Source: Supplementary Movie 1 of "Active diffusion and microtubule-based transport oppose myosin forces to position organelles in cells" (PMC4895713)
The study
The authors use live imaging, cytoskeleton drugs, mutants and a mathematical model to ask how peroxisomes and lipid droplets are positioned in the long hyphal cells of the fungus Ustilago maydis, with a comparison in mammalian COS-7 cells.

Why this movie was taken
It is part of the basic description of peroxisomes in hyphae of the control strain, with no drug treatment mentioned for this movie. Peroxisomes carry the fluorescent marker GFP-SKL; contrast appears inverted, so signal is dark on a pale background. Parts of two hyphae are in view. In the first frame the cell edges are outlined in black and the nucleus of the upper cell is marked in blue; these are drawn annotations, absent from the last frame. Each hypha is a single elongate cell that grows at one end. There are 300 frames; the printed clock runs from 0 to 42.421, apparently seconds (about 0.14 s per frame). The scale bar reads 5, presumably µm.

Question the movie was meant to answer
Where are the peroxisomes along the hyphal cell, and how, if at all, do individual peroxisomes move over tens of seconds?

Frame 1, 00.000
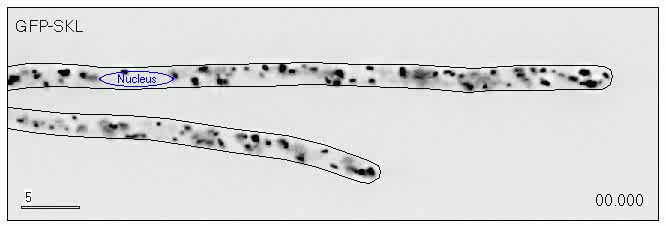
These hyphae spread their peroxisomes along the whole visible length of the cell rather than gathering them in one region. GFP-SKL carries the peroxisomal targeting signal SKL, so the import machinery pulls it into the matrix and each dark spot is a peroxisome or a tight group of them. Peroxisomes break down fatty acids and handle hydrogen peroxide, so a wide spread would put that chemistry within reach of all the cytoplasm in a long cell that grows at one end.

In the upper cell peroxisomes extend from behind the nucleus almost into the rounded growing tip; in the lower cell, whose nucleus is not marked, they fill the visible length up to its tip. A few sit close together at each tip. Spacing is irregular, with pairs, clusters and short gaps. Few show at the nucleus, probably because it fills much of the hypha's width, though the drawn label could hide some. Fainter, blurred spots are probably peroxisomes above or below the focal plane.

Known from other work, kinesin-3 and dynein carry early endosomes along microtubules in these hyphae, and peroxisomes can hitchhike on them [PMC5176036]; myosin-5 moves cargo along actin toward the tip. Thermal motion and cytoplasmic stirring also act on organelles. A single frame cannot separate these. Directed transport should give long, straight runs, whereas diffusion should give small, random steps.

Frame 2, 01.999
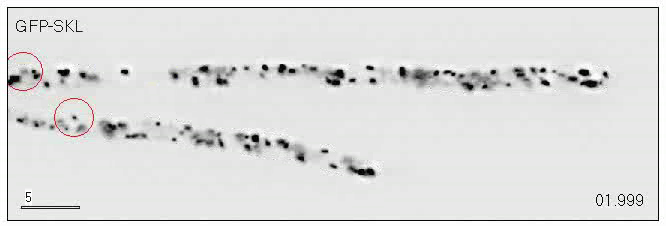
Nearly all the peroxisomes sit where they were. The clusters at both growing tips, the elongated group along the lower cell's edge and the peroxisomes behind the nucleus keep their arrangement in fine detail, more exactly than two seconds of jostling in crowded cytoplasm should allow. The opening view is therefore probably a held title image taken a moment before this one, so the match cannot show that no peroxisome ran during the time on the clock. In other studies of these hyphae, motor-driven early endosomes move at roughly 2 µm per second, so a run would become obvious within about half a second of true imaging.

With the drawn nucleus gone, just one distinct peroxisome remains beside it, near the cell edge, so the sparseness there is real and fits exclusion by the nucleus. The authors' new circles, one on a faint peroxisome near the rear limit of the upper cell and one on a small peroxisome in the lower cell, probably mark peroxisomes about to move.

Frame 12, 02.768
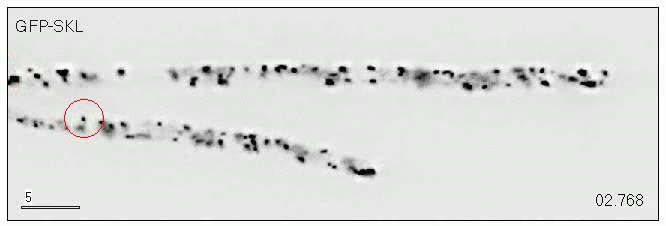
Two peroxisomes are now making directed runs while almost all the others stay put. In the upper cell, a faint peroxisome behind the nucleus travels about 1 µm away from the growing tip in roughly 0.4 s, then leaves the visible part of the hypha. That is 2 to 3 µm per second, close to the early-endosome speed noted before. In the lower cell, a small peroxisome heads tipward, covering about 0.8 µm in the same sense throughout at roughly 1 µm per second, with little progress at the end.

Their neighbours shift by 0.3 µm or less, so bulk cytoplasmic flow is an unlikely cause. Motor transport along a microtubule, probably by hitchhiking on endosomes, fits better, though no endosome or track is labelled here. Direction alone cannot identify kinesin-3 or dynein, because microtubule polarity is known to be mixed in parts of these hyphae. The authors' circles follow these movers, supporting the earlier guess.

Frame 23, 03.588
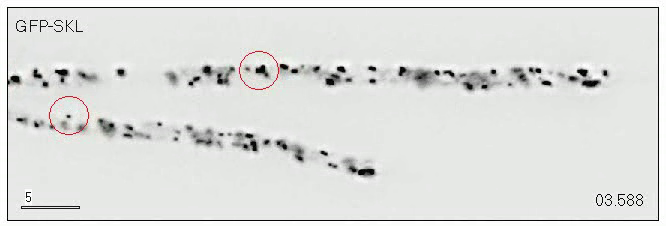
Peroxisome transport here is bidirectional: in the lower cell, the peroxisome that had been heading tipward has reversed and now moves steadily away from the tip, about 1.2 µm in 0.8 s. Reversal fits a carrier with opposing motors; in other work, early endosomes switch between kinesin-3 and dynein. A switch to an oppositely oriented microtubule is also possible.

In the upper cell, a peroxisome ahead of the nucleus leaves a close neighbour and runs rearward at about 1.5 to 2 µm per second until its signal overlaps the next peroxisome. The joint signal then changes shape, probably because the mover is squeezing past; overlap is no evidence of fusion.

Farther tipward in the lower cell, two uncircled peroxisomes pass each other. One separates from a pair and travels roughly 1 µm toward the tip along one side of the hypha; the other leaves the cluster ahead and travels about 1.3 µm rearward along the opposite side in 0.8 s. Passing in opposite directions within 2 µm needs separate tracks or carriers, and with the surrounding peroxisomes mostly stationary it is strong evidence against bulk flow.

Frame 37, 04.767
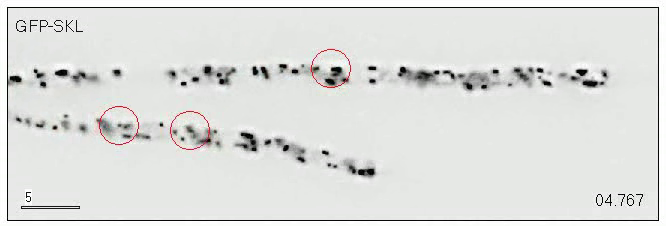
Peroxisomes here move in short, intermittent bursts, with few travelling at once. In the lower cell, the peroxisome that reversed has stopped and stays at the cell edge. Another now leaves a blurred group and heads tipward, about 0.8 µm in 0.4 s, while farther tipward one marked by the authors runs rearward roughly 2 µm in 0.7 s, though its signal is hard to follow through its neighbours.

In the upper cell, the rearward runner ahead of the nucleus does get past the peroxisome it overlapped: it emerges on the far side, travels about 1 µm beyond and stops against a small peroxisome by about clock 04. The two signals part cleanly, which argues against fusion. The runner and the small peroxisome then drift together about 0.5 µm back tipward, which random motion could explain. Behind the nucleus, an uncircled peroxisome creeps, then jumps about 0.4 µm in 0.2 s, then slows beside another group. A circle farther tipward suggests another rearward run beginning.

These stop-start speeds fit brief attachment to a motor-driven carrier, with release or a stall ending each run. The tip clusters barely change, so individual transport currently leaves the overall distribution intact.

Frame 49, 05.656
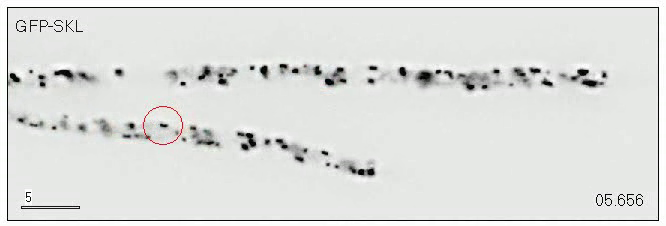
Peroxisomes in both cells end their runs beside other peroxisomes, so individual transport shuffles neighbours without emptying any region. In the lower cell, the rearward runner covers roughly 2 µm in 0.9 s. About half of that comes in the first 0.3 s; it then slows as it slips past a small, faint peroxisome, moves on, and draws up to a stationary peroxisome until their signals join. The tipward mover behind it travels nearly 1 µm in 0.3 s and stops above a stationary pair.

In the upper cell, the suspected rearward run is confirmed but short: the peroxisome leaves its cluster and halts within about 1 µm. Two uncircled peroxisomes also shift tipward. One separates from an overlapping partner and hops about 0.5 to 0.7 µm to the next; another creeps 0.5 µm over the whole interval.

The fast bursts fit microtubule motors. The creep could be a hindered carrier or a chance run of random steps. Slowing near neighbours may reflect crowding, though motor detachment would look the same.

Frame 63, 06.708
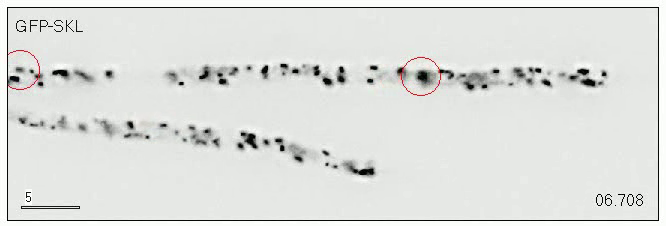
Behind its nucleus, the upper cell now moves peroxisomes both ways at once. A faint peroxisome enters from the unseen rear part of the hypha and runs about 1 µm tipward in roughly 0.4 s, close to 3 µm per second. Earlier one left rearward here, so traffic across this region runs both ways, though the two could be the same peroxisome. Within about 10 µm of this newcomer, the lone peroxisome beside the nucleus creeps rearward, then speeds up to about 1.5 µm per second, for roughly 0.8 µm in all. Creep leading into a run suggests that a slow or hindered phase can precede effective motor pulling, though the creep alone could still be chance.

Ahead of the nucleus, another peroxisome marked by the authors heads about 1.7 µm tipward in 0.5 s until its signal merges with a blurred group. In the lower cell, the recent rearward runner stays put, and a cluster nearer the tip becomes more compact through submicrometre shifts. Both tip clusters persist.

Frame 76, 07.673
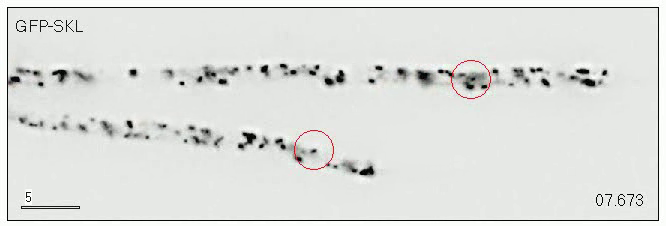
The lone peroxisome at the rear of the nucleus has reversed and is now carried tipward into the sparsely occupied nuclear region. It covers about 2 µm in 1 s at a nearly steady 2 µm per second, without the stops seen in most earlier runs. A peroxisome can thus be carried alongside at least the rear part of the nucleus, probably because microtubules run past it; no peroxisome has yet been seen to travel its whole length, about 6 µm as drawn. The reversal again fits a carrier with opposing motors, though a switch to another track is possible.

Ahead of the nucleus, the tipward mover did not end its run in the blurred group. The authors' circle follows it about 4 µm farther, into the next cluster, but its signal is too entangled with its neighbours for a reliable speed.

In the lower cell, a peroxisome just behind the tip cluster sits still for nearly half the interval, then runs about 1 µm rearward at roughly 2 µm per second. This abrupt start fits capture by a passing carrier. Most other peroxisomes hold their places.

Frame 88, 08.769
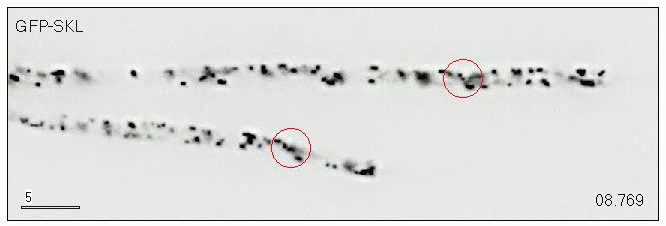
Two peroxisomes are again under directed transport. In the lower cell, the one that had just left the region behind the tip cluster keeps running rearward, about 2 µm in 1.1 s at a nearly even 1.9 µm per second. It passes within about 1 µm of a stationary peroxisome without visibly slowing or dragging it along, then draws close to a stationary pair. Neighbours therefore need not halt a carried peroxisome, which weakens crowding as a general reason for stopping.

The lone peroxisome beside the upper cell's nucleus has stopped, shifting by no more than about 0.2 µm. No other distinct peroxisome is near it, so detachment from its carrier is a likely cause, though hindrance by the nucleus is possible.

Ahead of the nucleus, the authors' circle goes about 0.7 µm tipward, then over 1 µm rearward, suggesting another reversal, but its peroxisome is hard to separate from the surrounding cluster. Most others only jostle, and both tip clusters persist.

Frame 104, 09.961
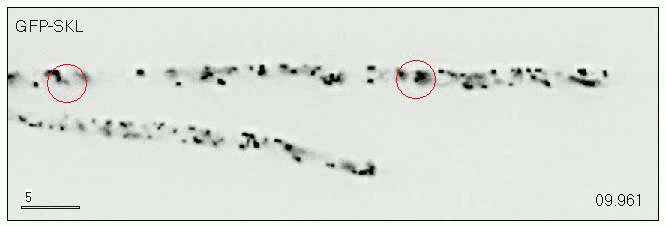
Bidirectional transport can return a peroxisome almost to where it started. In the upper cell, the marked peroxisome ahead of the nucleus reverses fully: it moves slowly rearward out of the cluster for about 0.4 s, then runs until its signal darkens the blurred group it had passed on its tipward trip. The authors' circle moves about 4 µm in 1.2 s, supporting the suspected reversal, though overlap makes the peak speed and the peroxisome's identity uncertain. Such shuttling mixes peroxisomes with little net displacement, probably because opposing motors alternate on its carrier.

Behind the nucleus, one faint marked peroxisome moves rearward into a dense group and is lost. Another signal creeps tipward to a cluster, and a faint peroxisome then appears beyond that cluster, perhaps starting a run. The lone peroxisome beside the nucleus drifts only about 0.5 µm tipward, far slower than its earlier run.

In the lower cell, the rearward runner has stopped by the stationary pair. Both tip clusters remain.

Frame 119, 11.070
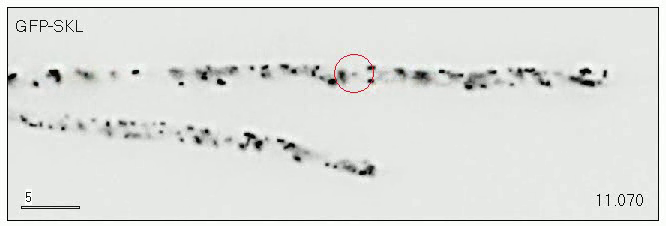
The upper cell's marked peroxisome ahead of the nucleus is still on a sustained rearward run, about 5 µm in 1.1 s, following its recent reversal. It threads between two peroxisomes at opposite cell edges and emerges as a faint, isolated signal. That pair barely moves, so the runner is probably on its own track through the mid-cell rather than swept along by flow. Nearly 5 µm per second is about twice the earlier runs; microtubule transport remains likely, but the match to typical early-endosome speed is looser here.

Behind the nucleus, the suspected tipward run is borne out. A faint peroxisome comes out of a blurred group, then slows in open cytoplasm almost 2 µm short of the lone peroxisome, where crowding by other peroxisomes cannot explain the slowing; carrier detachment fits better.

The cluster ahead of the runner loosens through submicrometre shifts, so such contacts are not fixed. The lower cell shows only jostling.

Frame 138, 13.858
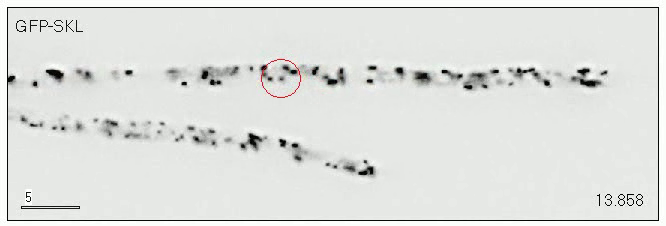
The upper cell is carrying one peroxisome on a long rearward haul, which shows that transport here is not limited to brief hops. Following the authors' circle, it goes about 6 µm farther in 2.8 s, or roughly 11 µm since clock 09.961. It passes through two crowded groups and emerges as a faint, separate signal, although overlap inside the groups leaves its identity partly dependent on the circle. By the clock it drops from more than 4 to about 2 µm per second near 11.4, but that is just when the printed time between images more than doubles, while its step per image stays near 0.34 µm. The slowing may therefore be one of timing and not of the carrier; an unbroken run at one speed is the simpler reading. The groups it crosses are left almost in place, so a passing carrier need not drag neighbours along.

Just behind the runner, a peroxisome separates from a pair by under 1 µm, then edges back, which random motion could explain. Behind the nucleus, the lone peroxisome and the faint newcomer creep nearly 1 µm closer together, far slower than the runs. The lower cell's groups change shape through submicrometre shifts, and both tip clusters persist.

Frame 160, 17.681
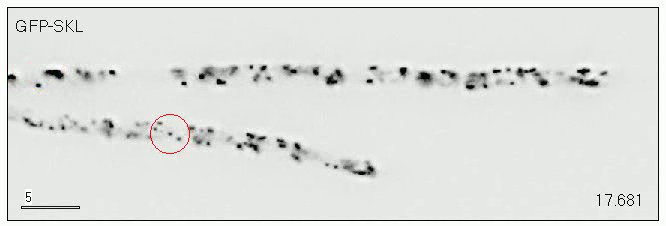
The long rearward haul in the upper cell now ends, while transport at the rear of the cell continues the other way. The runner catches up with another peroxisome, their signals join for about a third of a second, and a peroxisome then emerges beyond it, roughly 0.8 µm farther on, where it stays. In all it covers about 2 µm in 1.4 s before stopping in fairly open cytoplasm, so carrier detachment fits better than a collision; which of the two peroxisomes went on cannot be told from the overlap.

A faint peroxisome enters from the unseen rear and runs tipward at about 1.5 µm per second, pauses for nearly 1 s, then runs again at 1.5 to 2 µm per second until it is lost in the dense elongated group. A pause between two runs in one direction fits release and recapture, or a stalled carrier.

Behind the nucleus, the lone peroxisome and its faint companion both drift more than 1 µm rearward at about 0.3 to 0.4 µm per second, while the group behind them stays put. Their shared direction and pace hint at a local common cause, perhaps slow nuclear or cytoplasmic movement, although the nucleus is unlabelled here.

In the lower cell, a newly circled peroxisome sits apart from its neighbours, perhaps about to run.

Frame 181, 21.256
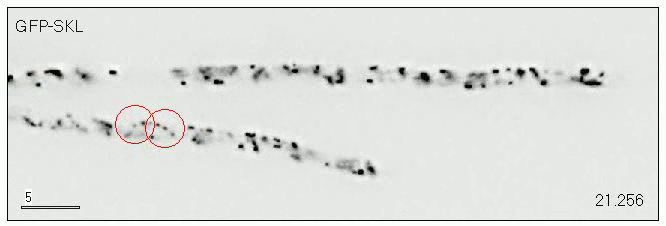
In the lower cell a carried peroxisome arrives beside a resident one, rests with it, and then two departures in opposite directions start from the same spot. The peroxisome suspected of being about to run goes about 1.5 µm rearward in 0.8 s and stops against a stationary peroxisome. Nearly 2 s later that pair parts: one signal goes about 1.3 µm rearward, fast then slowing, and another about 1.2 µm tipward, in under 1 s. Because two peroxisomes had met there, parting needs no fission and shows that contact did not end in fusion, although the faint signals are followed largely by the authors' circles. Two independent carriers on nearby microtubules fit better than flow. Farther tipward an uncircled peroxisome also moves about 1 µm rearward along the edge of a blurred group, at up to 1 µm per second.

In the upper cell, the faint companion probably joins the group behind it, about 1 µm rearward in little over 1 s, while the lone peroxisome stays put. Their earlier shared drift was therefore not a lasting joint movement. A peroxisome also emerges at the rear of the elongated group, pauses nearly 2 s, then shifts another 0.5 µm rearward; it may be the earlier tipward entrant reversing. Both tip clusters persist.

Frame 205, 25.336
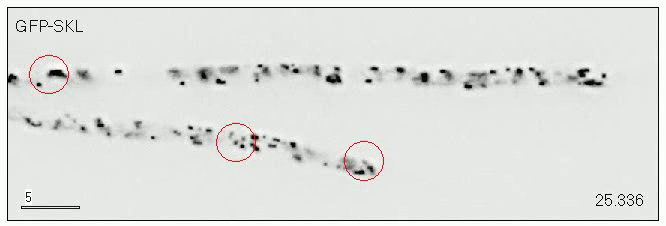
Directed transport nearly stops for more than a second, then resumes in several places, in keeping with carriers engaging peroxisomes only occasionally. In the lower cell, the tipward member of the split pair goes roughly 0.8 µm farther in 0.7 s and is then no longer circled. Later a peroxisome leaves a dense group farther tipward; following the circle, it moves about 1 µm rearward in 1.3 s while the group loosens. Another, circled at the very tip, edges under 0.5 µm rearward. This may be the start of a run out of the tip cluster, but is still within the range of jostling.

Behind the upper cell's nucleus, the peroxisome that had left the elongated group returns, covering over 1 µm tipward in uneven steps at about 0.3 µm per second until their signals join. Its pace fits hindered transport or biased-looking random motion better than a free motor run. The lone peroxisome drifts about 0.4 µm tipward, but the blurred group between them stays put, so flow of the whole cytoplasm is unlikely.

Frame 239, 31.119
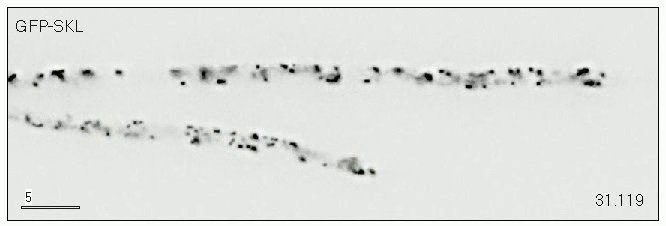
Slow, short movements now open a lasting gap in the lower cell. Two peroxisomes that lay near each other in open cytoplasm, one probably the tipward member of the earlier split pair, creep together about 1.1 µm tipward at 0.3 to 0.4 µm per second and join the next group by about clock 28.5. They leave roughly 2.5 µm of hypha almost without peroxisomes, and nothing refills it in this interval. Their shared slow pace could mean a hindered common carrier or local cytoplasmic movement.

The suspected departure at the lower tip is real but short: a faint peroxisome detaches from the apical one, goes about 0.7 µm rearward in 0.7 s, and settles on the blurred part of the tip cluster. Toward the rear of the visible lower cell, a tight pair holds together until about clock 27.2, then splits; one member goes about 1 µm away from the tip within 2 s and stays beside the next peroxisome.

In the upper cell, a peroxisome emerges from the rear of the elongated group by clock 30.1, less than 1 µm from it. It may be the one that had just rejoined that group, which would mean the signals only overlapped. Hops this short do not exclude chance motion. The lone peroxisome behind the upper nucleus stays put.

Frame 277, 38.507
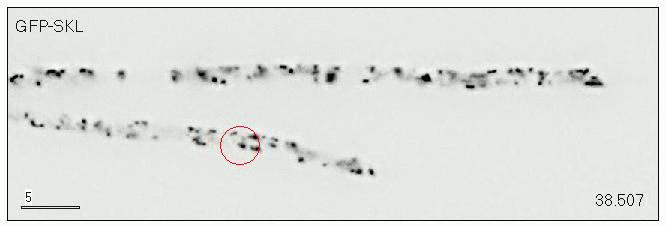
Directed transport is rare here: only one run stands out in more than seven seconds, in the lower cell. A faint, elongated peroxisome first creeps roughly 0.8 µm rearward by about clock 35.3, turning from nearly crosswise to more lengthwise. This turning suggests it is not rigidly anchored, and thermal or cytoplasmic stirring could produce both changes. It then barely advances until about clock 37.5, when the authors circle it. Within the next second it goes just over 1 µm tipward until its signal joins a darker neighbour. The faster, reversed movement fits a carrier engaging a previously wandering peroxisome, probably on a microtubule.

In the upper cell, an elongated signal ahead of the nucleus resolves into two peroxisomes about 0.8 µm apart, which then stay put; overlap or fission could precede this. Nearby, an edge peroxisome shifts almost 1 µm rearward in about 2 s, mostly in the first second, and stops beneath a blurred group. At about 0.4 µm per second on average this lies between jostling and a run. Such wandering rearranges neighbours, but it does not refill the gap of about 2.5 µm in the lower cell, so mixing over this distance is slow compared with seven seconds.

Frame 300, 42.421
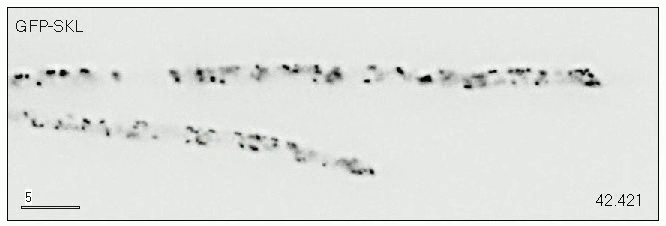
One more motor-like run plays out in the lower cell, while the rest of both hyphae only jostles. The peroxisome that had joined a darker neighbour did not stop there: following the authors' circle, it goes about 3.5 µm farther tipward in 1.4 s. That steady pace of near 2.5 µm per second fits early-endosome-like microtubule transport. It passes through a dense group and is then no longer circled, so overlap hides where the run ends.

Behind the upper nucleus, the lone peroxisome creeps about 0.4 µm rearward over several seconds, and the elongated group separates into two clumps through submicrometre shifts. In the lower cell's rear, a compact signal stretches into what are probably two overlapping peroxisomes.

Both tip clusters, the sparse nuclear region and the short empty stretch in the lower cell persist to the end. Rare bidirectional runs plus constant small wandering probably mix peroxisomes without biasing them toward either end, though local gaps can outlast 10 s. Testing which process keeps the distribution wide would need motor mutants or cytoskeleton drugs.

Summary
These hyphae keep peroxisomes spread along their visible length while moving only a few of them directionally at any moment. At clock 00.000, GFP-SKL-filled peroxisomes reach from behind the upper cell's nucleus almost to both growing tips, and are sparse beside that nucleus. Most only jostle over short distances. In other work this jostling is mainly energy-dependent stirring by moving early endosomes rather than purely thermal [PMC5176036], and in the authors' drug movie peroxisomes almost freeze when CCCP is added. Between about 02 and 18 s, individual peroxisomes make intermittent runs in both directions, often at 1 to 3 µm per second, and some reverse. The longest is a rearward haul of roughly 17 µm in the upper cell from about 09 to 15 s, followed largely by the authors' circle. Later runs are fewer, though a lower-cell peroxisome still goes about 3.5 µm tipward near 39 s. Neighbours mostly stay put, and two peroxisomes pass each other in opposite directions, so motor transport along microtubules, probably by hitchhiking on early endosomes, fits better than bulk flow. By 28.5 s slow creeping opens a gap of about 2.5 µm in the lower cell that lasts to the end. At 42.421 the overall distribution otherwise persists, with no visible shift to either end.

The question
The movie answers where peroxisomes are clearly for the visible parts of the cells: they are irregularly spaced but widespread up to the tips, and thin out at the upper nucleus (compare 00.000 and 42.421). It answers how they move only partly. Most wander within small regions, whereas a minority make rare, bidirectional, stop-start runs. Frames around 02.768 to 03.588 show a lower-cell peroxisome reversing, 08.769 to about 15.1 show the long haul, and 21.256 shows opposite departures from one place. Speeds before and after about 11.4 s should not be compared closely, because the printed time per image more than doubles there while the movement per image does not change. Crowding obscures some identities. Without labelled motors, endosomes or microtubules, the movie cannot identify the carrier or what keeps the distribution wide.

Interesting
First, the lone peroxisome behind the upper nucleus runs about 2 µm tipward by 08 s, drifts back by about 21 s and ends near its earlier position. A tether, nuclear movement or chance could explain this. I am fairly sure of the path but unsure of the cause; imaging it with labelled nuclei and microtubules over many cells would help.

Second, some peroxisomes creep before running. This could mean that a carrier pulls against a tether or obstacle before moving freely. My confidence is low because random steps could look similar; two-colour imaging with early endosomes, with and without dynein or kinesin-3 function, would test it.

Third, signals repeatedly join and then separate, as in the upper cell between 03.588 and 04.767 and in the lower cell between about 18.5 and 20.5 s, where a runner rests against a resident before two signals part. I am confident that joining need not mean fusion, but unsure whether peroxisomes briefly adhere or merely overlap. Super-resolution imaging could show contact, and photoactivating one peroxisome's matrix would test for content exchange.

